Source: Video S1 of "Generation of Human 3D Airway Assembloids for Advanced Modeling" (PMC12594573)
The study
The authors grow human airway organoids from adult stem cells in biopsies of healthy donor lung, embedded in a basement membrane extract gel. They also combine organoid cells with lung fibroblasts from the same tissue and a GFP-labelled human endothelial cell line, without gel, to build multicellular "assembloids", and examine the composition and function of both models.

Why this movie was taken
It belongs to the functional checks on living cultures. The text cites Video S1 for airway organoids alone and the other two videos for assembloids. The view is a single panel that looks like transmitted light; no fluorescent marker or treatment is given, so colours do not report any molecule. The donor, passage, culture day, frame interval and playback speed are not stated, and no clock is printed. The file has 132 frames. Scale bar 40 µm. The dark curved object at the bottom edge is not identified by the paper.

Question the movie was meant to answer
Does the living organoid, or any part of it, show activity during the recording, and if so, what kind and where?

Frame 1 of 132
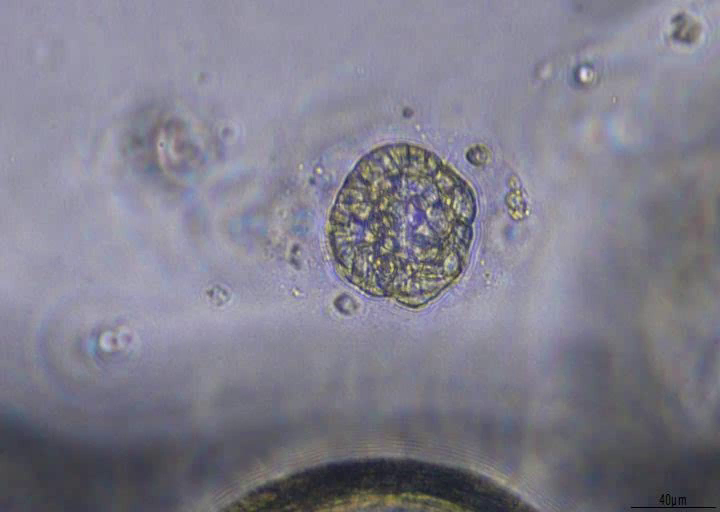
Human airway stem cells have built a small epithelial organoid here, about 78 by 68 µm by the scale bar. In airway organoids generally, basal stem cells divide and give rise to secretory cells, which release mucus and defensive proteins, and multiciliated cells, whose dynein-driven cilia beat several times a second or faster. Cells in basement membrane gel usually set their basal side against the matrix through integrins and turn their apical side, with any cilia, toward an enclosed lumen. Beating there would stir trapped fluid and mucus rather than clear it. Some dense airway organoids instead carry cilia on the outside [PMC8647008].

This organoid looks intact and cohesive: its cells are packed tightly behind a smooth, sharp, slightly lobed border, and those along the rim stand like radial wedges, as expected of a polarised epithelium anchored at its outer face. A paler, irregular patch near the middle is probably a small lumen, though cells above and below overlap it in transmitted light. The separate round bodies and granular clump nearby may be single or dying cells shed into the gel.

The recording tests whether this tissue is active, and where. Cilia cannot be resolved and one frame carries no motion, so ciliary beating, contents swirling in the lumen, and rotation or crawling of the whole organoid all remain possible.

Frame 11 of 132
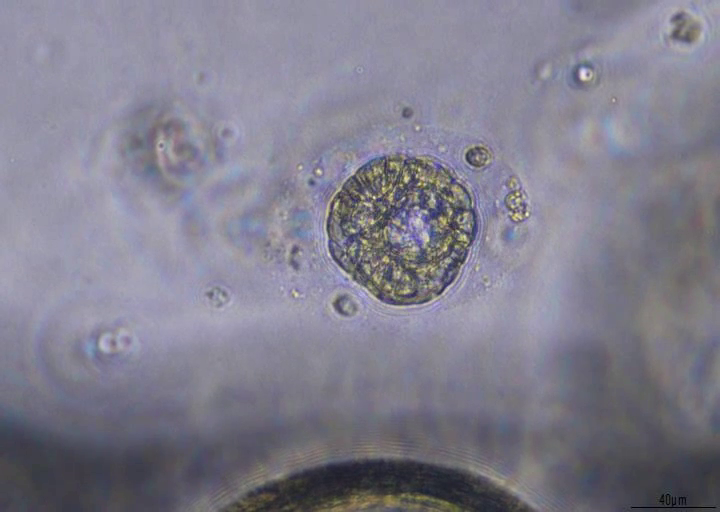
The whole organoid is moving, most likely turning within its gel pocket rather than beating in one spot. The pattern of rim cells is replaced step by step, and the lobe and notch near the lower shed cell flatten until the outline is nearly circular, about 6-7 µm shorter along its long axis. The neighbouring round cells and granular clump hold their places, so stage drift is excluded, and focus drift alone is unlikely. A slightly elongated body rolling partly through the focal plane would present new cells and a rounder cross-section; real contraction or rearrangement of cells could contribute. I cannot follow single cells well enough to give a direction.

The pale centre is now better enclosed by a ring of cells, strengthening the case for a lumen, though its changing texture cannot be assigned to cilia.

Two motors could turn an epithelial sphere. In chicken intestinal organoids in gel, rotation seen over hours is attributed to collective cell movement [PMC6514079]; airway spheroids with cilia on the outside propel themselves through fluid [PMC10811512]. The frame interval is unknown, so nothing yet favours either.

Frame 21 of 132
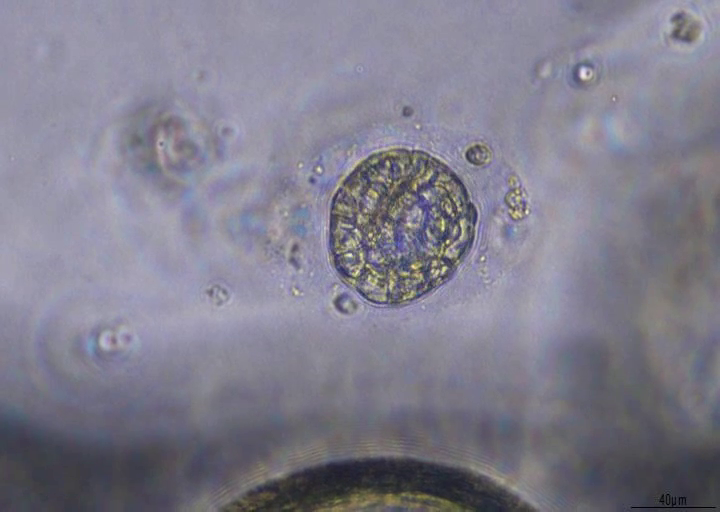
The organoid keeps turning as a unit, and this interval favours rolling over contraction. Its profile shortens along one axis from about 72 to 65 µm, then lengthens to about 75 µm, while its width stays near 70 µm. A slightly elongated body tipping about an axis close to the image plane would do this. The recovery argues against the lasting shrinkage I left open earlier, though a reversible change of shape is not excluded.

The pace is uneven. Cells in view change gradually while the profile shortens, but from about frame 15, as it starts to lengthen, most are replaced at each step, so the organoid seems to turn faster.

The inside changes with it: the pale centre is clearest near the shortest profile, ringed by radial wedge-shaped cells, then becomes veiled by overlying cells, with a small bulge now on one side of the rim. The lumen is therefore probably off-centre or unevenly walled and has tilted, rather than closed.

The adjacent shed cells and granular clump barely move, so the epithelium seems to slip past them without dragging them. Either crawling on matrix or outward-facing cilia could do that; neither motor is visible.

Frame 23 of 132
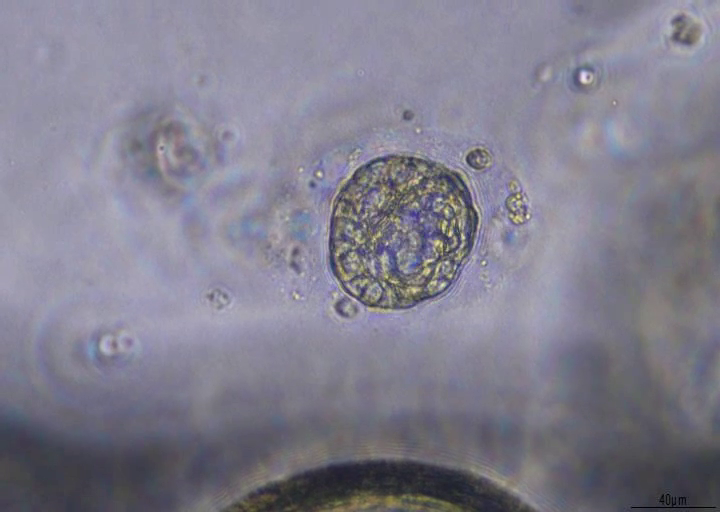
The organoid keeps turning almost in place, and quickly. Its profile holds at about 73-75 by 68-70 µm while the cells in view are replaced, most of them already between successive frames. Along one flank, narrow radial wedges give way to rounder cell profiles, as expected if the epithelium tilts from a side-on to a more face-on view. The pale centre becomes more lobed and seems to lie nearer the rim by the lower shed cell, which fits an off-centre lumen being carried round.

The small rim bulge stays nearly fixed relative to the organoid. A roll axis passing close to it would explain this, and also the earlier changes in length at near-constant width, but this is a guess.

Organoid and neighbouring bodies all shift together by 1-2 µm, a brief shake of the field rather than migration, and the shed cells stay sharp, so refocusing does not explain the new cell pattern. No localised beating or swirling can be identified, and the motor remains unknown.

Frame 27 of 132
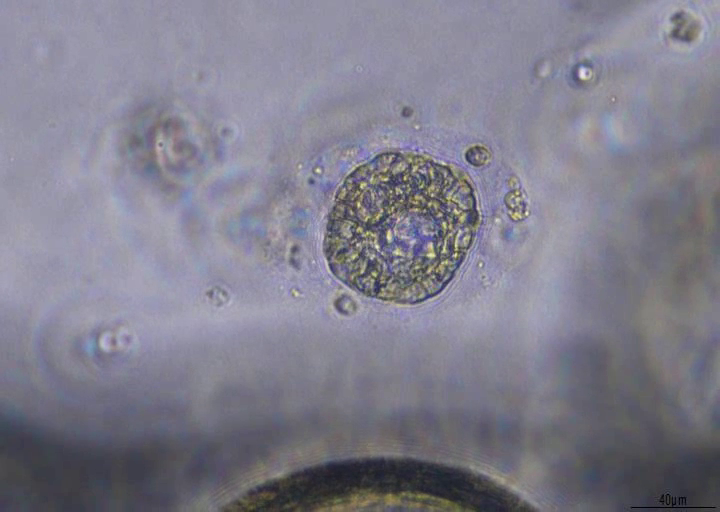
The organoid keeps rolling in its pocket, and a surface fold now gives the clearest sign of how. On the flank between the persistent rim bulge and the nearest round cell, a notch beside a lens-shaped lobe deepens, then largely flattens within about three frames, without visibly sliding along the outline. A groove between cells carried through the focal plane would do this, which fits an axis lying roughly in the image plane; a brief bulging of that cell is the main alternative. While the lobe is in view the longest diameter rises from about 76 to 79 µm, then begins to fall.

The lumen reads better too: scattered pale patches resolve into one compact area about 20-25 µm across, ringed by cells and set off-centre. It stays on the same side while the cells around it are replaced, so it may lie near the axis, weakening my earlier idea that it is carried round.

The neighbouring shed bodies move only with small shakes of the whole field. The motor is still unresolved: the lumen's flickering texture could come from rolling walls as easily as from cilia.

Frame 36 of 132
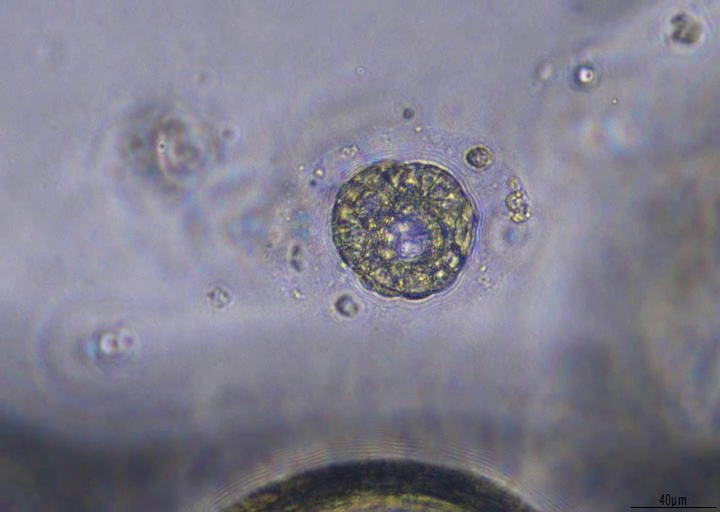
The organoid keeps turning and shows a smaller, rounder profile for a second time, going from about 72 by 73 µm to 66 by 69 µm. The rim retreats along most flanks, opening a gap beside the nearest lower shed cell, but barely shifts at the persistent bulge. The shed bodies keep their places and sharpness, so drift or refocusing is a poor explanation.

The length along a line from near the bulge, through the organoid, to the opposite rim stays close to 69 µm, as it has since the start; only lengths across that line change. Rolling about one fixed axis through the bulge region, lying near the image plane, is therefore enough, and the epithelium need not contract.

Cells along the outer rim now show as convex scallops separated by grooves, and a flattened cell profile appears on the opposite rim. Wedge-shaped cells surround a more compact pale lumen, about 15-20 µm wide. As before, the lumen reads best when the profile is short, which fits a recurring end-on view. Cells in view change slowly here, so the turning has eased. No beating or directed flow can be followed in the lumen.

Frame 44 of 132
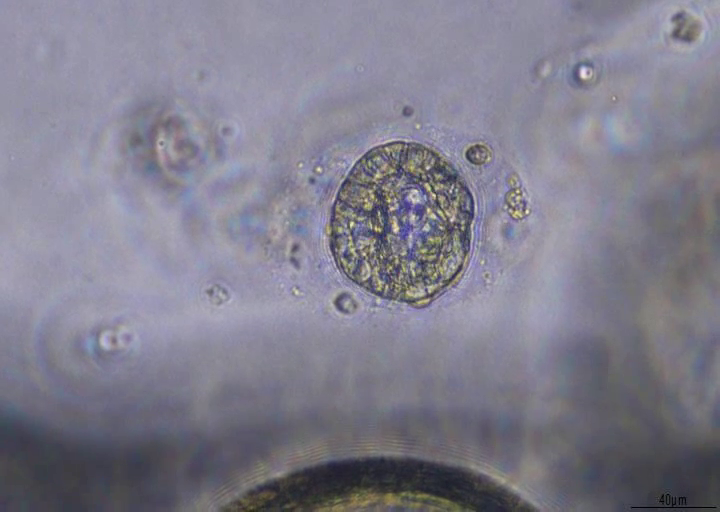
The organoid rolls from its short profile back to its long one, and its lumen now seems to change shape with the turn. The rounded profile, about 68 by 65 µm, barely changes for three frames while the basal scallops smooth out. It then lengthens steadily to about 77 µm, with width still near 67 µm, and the surrounding shed bodies stay put.

The compact pale centre becomes a narrower region, perhaps 30 µm or more long, running along the organoid's long axis beside a dark seam of cells. An elongated lumen, seen end-on and then side-on, would explain this better than fluid swelling or contraction. A plump cell profile appears on the rim near the upper shed cell and gives way to a row of narrow radial wedges.

Long profiles at the start, near frame 21 and now suggest a half-turn every 20-odd frames, though this is a guess. No beating or flow is resolved, and the motor remains unknown.

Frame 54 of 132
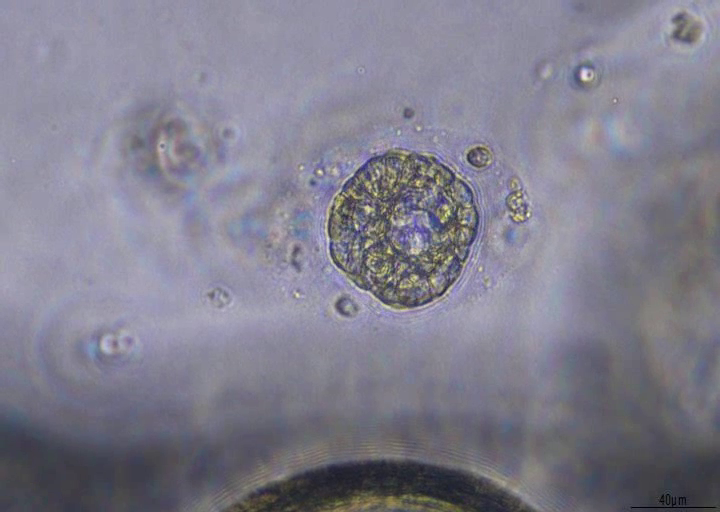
The organoid completes its first full turn here, as one cohesive epithelium. From frame 46 the cells, wedges and lumen pattern of the opening frames return one after another, frame 46 repeating frame 1 and frame 54 repeating frame 9, about 45 frames later. Even the fine granular texture inside the cells is restored, so the cells have kept their shapes and neighbours through the turn. Contraction or cell mixing would not do this. Such persistence is easier to understand if a turn is quick compared with the time cells need to crawl or move their organelles, though the real time is not stated.

The profile becomes rounder with little loss of area, going from about 78 by 67 µm to 75 by 70 µm. A groove opens on the rim near the lower shed cell, becomes a series of shallow scallops and then largely smooths out, as at the start. An oval cell profile on the opposite lower flank persists for several frames, so turning is gradual here.

The elongated lumen breaks into patches and then reads as a rounder area about 25 µm across, ringed by cells, as expected of an elongated cavity turning toward an end-on view. No ciliary beating or directed flow can be followed inside it.

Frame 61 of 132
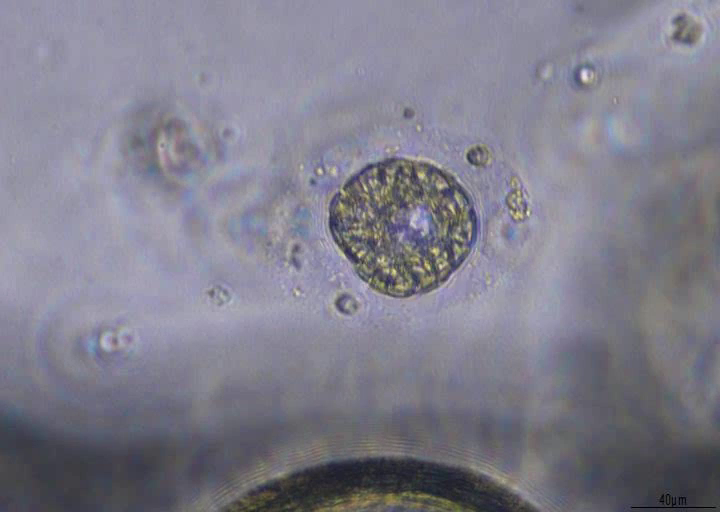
The organoid rolls into its short profile for the third time, retracing its first turn: the cell pattern of frames 3-16 comes back in the same order, about 45 frames later. Short views near frames 15, 37 and 60 are therefore half a turn apart. Its long axis shortens from about 75 to 65 µm while its width stays at 69-71 µm. The shortening is fastest around frames 55-59 and then levels off, as expected when an elongated body nears its end-on view. Both poles retreat while the shed cells hold their places. With the same cells returning to the same places, repeated contraction is no longer a useful alternative.

The lumen again becomes compact, about 15-20 µm wide, with long wedge-shaped cells radiating around it, so an elongated cavity seen end-on remains the best reading. It stays nearer the flank facing the granular clump, where the wall is thinner.

Cell borders blur at the end, but the neighbouring shed cells blur along the same direction, so the field shook; the cells did not change. No ciliary beating or flow is resolved.

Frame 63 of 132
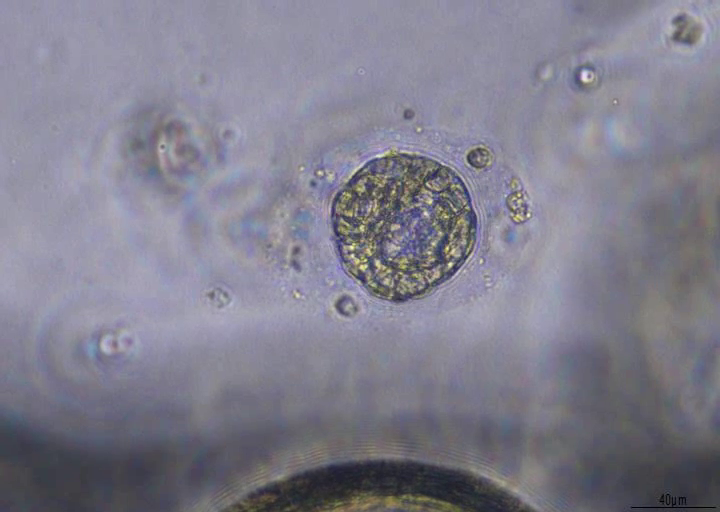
The organoid is turning out of its third short profile, again as one intact epithelium, and the turning has sped up: most cells in view are replaced at each step. In two frames its short axis lengthens from about 65 to 70 µm, while the perpendicular width changes by only about 1 µm. An uneven body tipping through the focal plane still fits better than swelling or relaxation after contraction. The shed cells shift by less than 1 µm.

The lumen widens from a compact patch to a mottled area about 25-30 µm across, bounded by a curved band of cells. Such a jump without clear growth of the organoid suggests a different slice through the elongated cavity, not fluid secretion. A rounded cell profile also comes into view on the rim beside the upper shed cell, just where one appeared at frame 18, one turn earlier, with the same cells around it.

Cell borders are sharp again once the field steadies. The speckle inside the lumen changes too, but with cell walls passing over it, I cannot assign it to cilia.

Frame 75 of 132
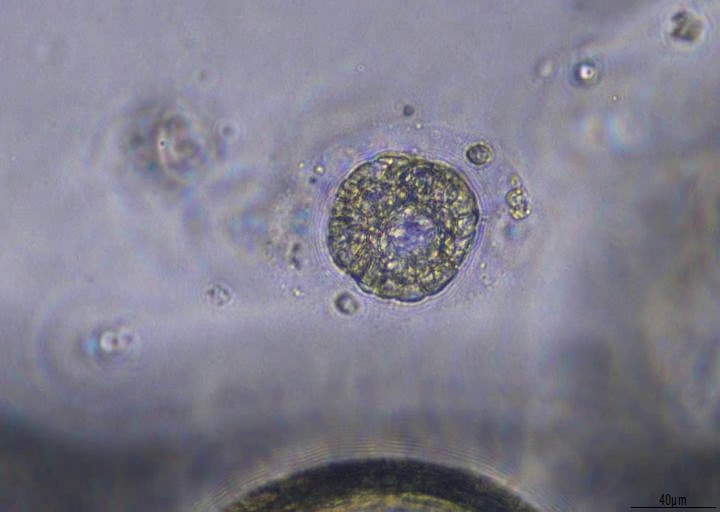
The organoid has rolled through another long profile and is heading back toward a short one, on schedule. Its long axis grows from about 71 to 75 µm by frame 67, and its longest diameter to about 79 µm around frame 69, then the profile rounds to about 70 by 72 µm, while the shed cells hold their places.

A notch opens around frame 69 on the rim between the persistent bulge and the upper shed cell, and flattens by frame 71. It is the groove seen near frame 25: the cells around it, and the frames before and after, return in the same order, so the epithelium makes one full turn in about 44 frames. Return of a lasting surface feature means near-rigid rolling, not repeated contraction.

The turning is again fast while the profile lengthens, with most cells replaced at each step up to about frame 69, and slower afterwards, as in the first turn.

The lumen goes from a broad, mottled area to a compact one about 20-25 µm across, ringed by wedge-shaped cells, as expected near an end-on view. Scallops reappear beside the lower shed cell. Ciliary beating remains unresolved.

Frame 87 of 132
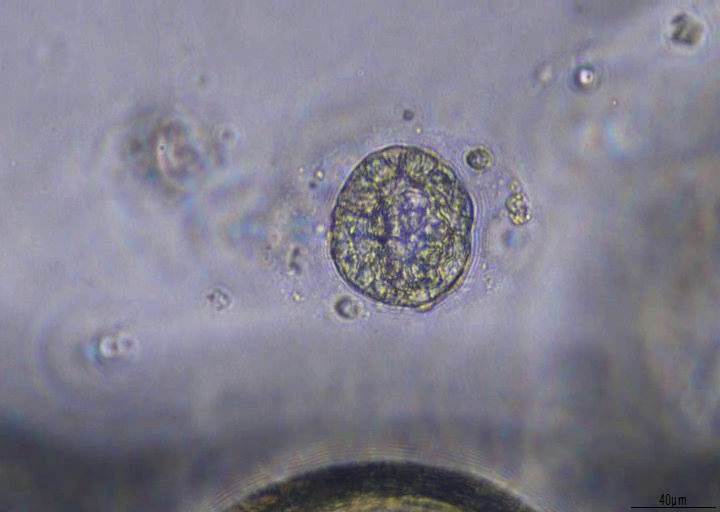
The organoid completes another short-to-long roll, and the same cells keep returning after about 44 frames. Its long axis falls from about 70 to 64 µm around frames 81-83, then grows quickly to about 79 µm by frame 87, while its width changes little, from about 71 to 68 µm. Nearly all cells in view are replaced at each of these last steps, so turning is fastest as the profile lengthens, as at frames 39-44.

Around frame 79 scallops line the rim near the lower shed cell, a flattened cell profile lies on the opposite rim, and the lumen is compact (about 20 µm), repeating frames 35-36. By frame 87 the lumen is an elongated patch beside a dark seam of cells, as at frame 44. Such ordered return means near-rigid rotation, with cells keeping their neighbours, probably through strong junctions.

The shed cells share only a small shake, but a loose bright speck beside the rim opposite the bulge moves about 8 µm along it while the organoid turns fast. The space around the organoid is therefore probably fluid or soft enough to be stirred. The motor is not visible, and luminal texture changes with the roll, so ciliary beating remains unresolved.

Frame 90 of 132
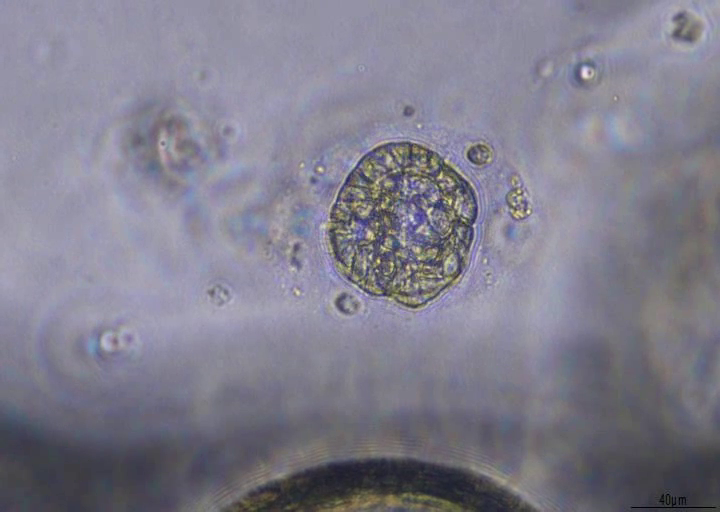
The organoid brings a familiar face of its epithelium back into view for the second time, so it has now made two full turns as a nearly rigid body. A notch opens on the rim near the lower shed cell with a blunt lobe beside it, and a pale oval cell profile appears on the opposite lower flank. The same cells, in the same arrangement, were here at frames 46-47 and at frame 1, about 44 and 89 frames ago. Cells therefore keep their places over successive turns.

Turning is uneven: most cells in view are still being replaced up to frame 88, but the same wedges, notch and oval cell persist from frame 89 into frame 90. This slowing comes as the profile reaches its full length, as it did one turn ago, so it belongs to the rotation. A brief shake blurs frame 88 but does not explain it. The profile stays long, about 78 by 69 µm.

Near the upper shed cell, wedge cells about 14 µm tall end along a shared inner arc, probably their apical border. No ciliary beating is resolved there.

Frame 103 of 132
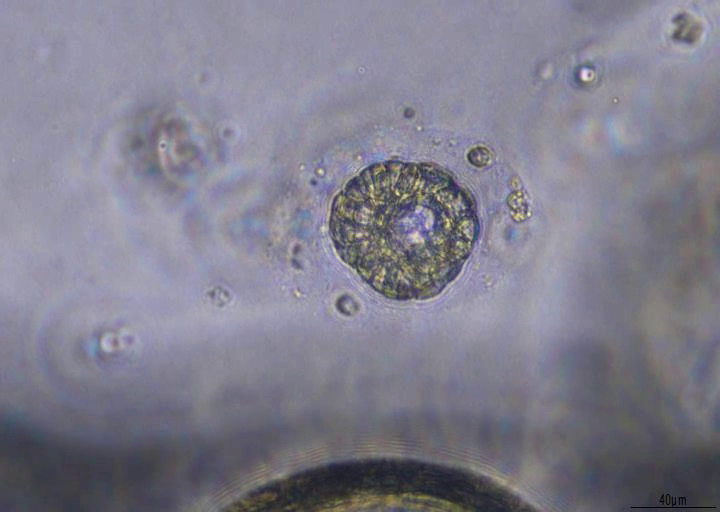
The organoid rolls from its long profile into a fifth short one, again on schedule: short views fall near frames 16, 38, 61 and 81, and another is being reached now. Its long axis holds at about 77-78 µm until frame 94, then shortens to about 74 µm by frame 97 and 68 µm at the end, while width stays near 71 µm. Most of the retreat is at the rim nearest the upper shed cell, and the shed cells barely move.

Each view repeats those of frames 47-59 and frames 2-14 so closely that the granules inside the cells line up as well. After two turns the match is hardly poorer than after one, so I see no cell rearrangement, division or lasting contraction. The turning is slow here and regular, but not steady, since it speeds up whenever the profile lengthens.

The notch and lobe flatten by about frame 97, and the oval cell is then lost. The lumen gathers into one area about 20 µm wide, ringed by long wedge cells, with a thinner wall toward the granular clump. It keeps to that side through every half-turn, so it is probably offset along the roll axis.

Scallops now line the rim opposite the lower shed cell, perhaps those of frame 79 carried half a turn. Luminal shimmer returns in register with the walls, so it needs no cilia to explain it.

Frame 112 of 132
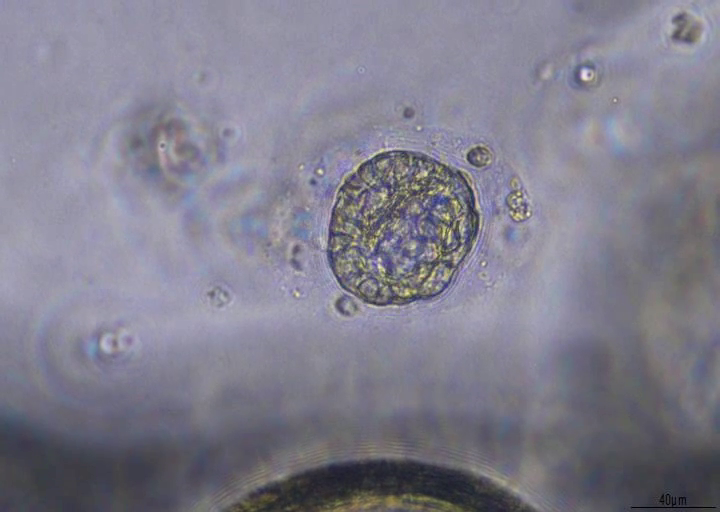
The organoid rolls out of its fifth short profile, again as one cohesive epithelium and again quickly. It stays near 69 by 66 µm through frame 105, lengthens fastest between frames 106 and 109 to about 74 µm, and then reaches about 78 µm along a line toward the upper shed cell, with little change in the shed cells. Most cells in view are replaced at each step. A shake of the field blurs frames 107-108, but the change in size is real.

By frame 109 the rim bulge facing the granular clump is dark and prominent, and the cells around it are those of frames 65 and 20. The notch and lens-shaped lobe seen near frames 25 and 69 have not yet come back by frame 112, as expected at about 44 frames per turn.

The compact lumen spreads into an elongated area about 30 µm long beside a dark seam. Frame 87 showed a seam too, roughly half a turn ago, so it does not mark a single face; it is probably the thicker lumen wall, whose cells' apical borders align edge-on. A rounded cell profile beside the lower shed cell may be a wedge cell cut across. No luminal motion separate from the rolling walls can be followed, so ciliary beating remains unresolved.

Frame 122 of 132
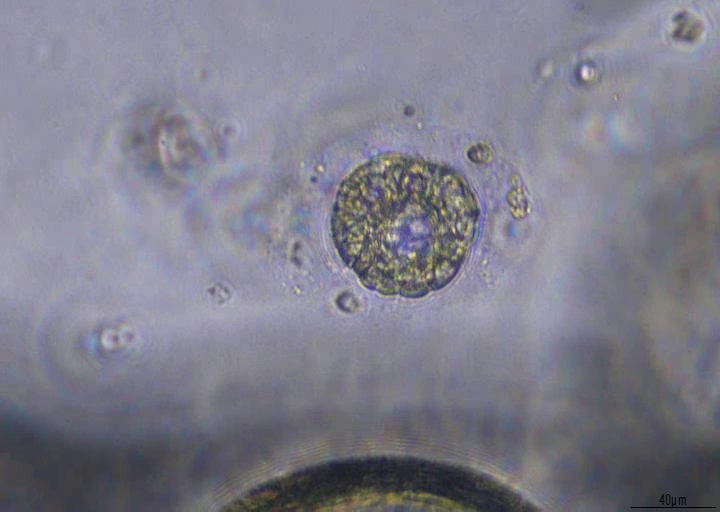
The organoid rolls toward a sixth short view, and its epithelium returns in the expected order. At frame 113 the notch and lens-shaped lobe reopen between the bulge and the upper shed cell, then flatten within about two frames. This is their third appearance, after frames 25 and 69, exactly 44 frames apart, so one groove is being carried round. The longest diameter, about 79 µm with the lobe in view, then falls to about 70 µm. Both poles retreat by 2-3 µm relative to the shed cells, opening a gap beside the lower one.

Scalloped cell bases emerge there by frame 119, with a compact lumen about 20 µm wide; frame 122 repeats frames 77-78 and 33. Scallops lined the opposite rim at frame 103, so the same cells may be carried from side to side, which local contraction would not explain. Cell junctions are therefore probably holding neighbours in place through successive turns.

The turning is slow again while the profile shortens. The blur at the end is shared by the shed cells, so it is a shake and not a change in cell shape. The lumen's bright spots return with the walls around them; they do not reveal ciliary beating, and the motor remains unseen.

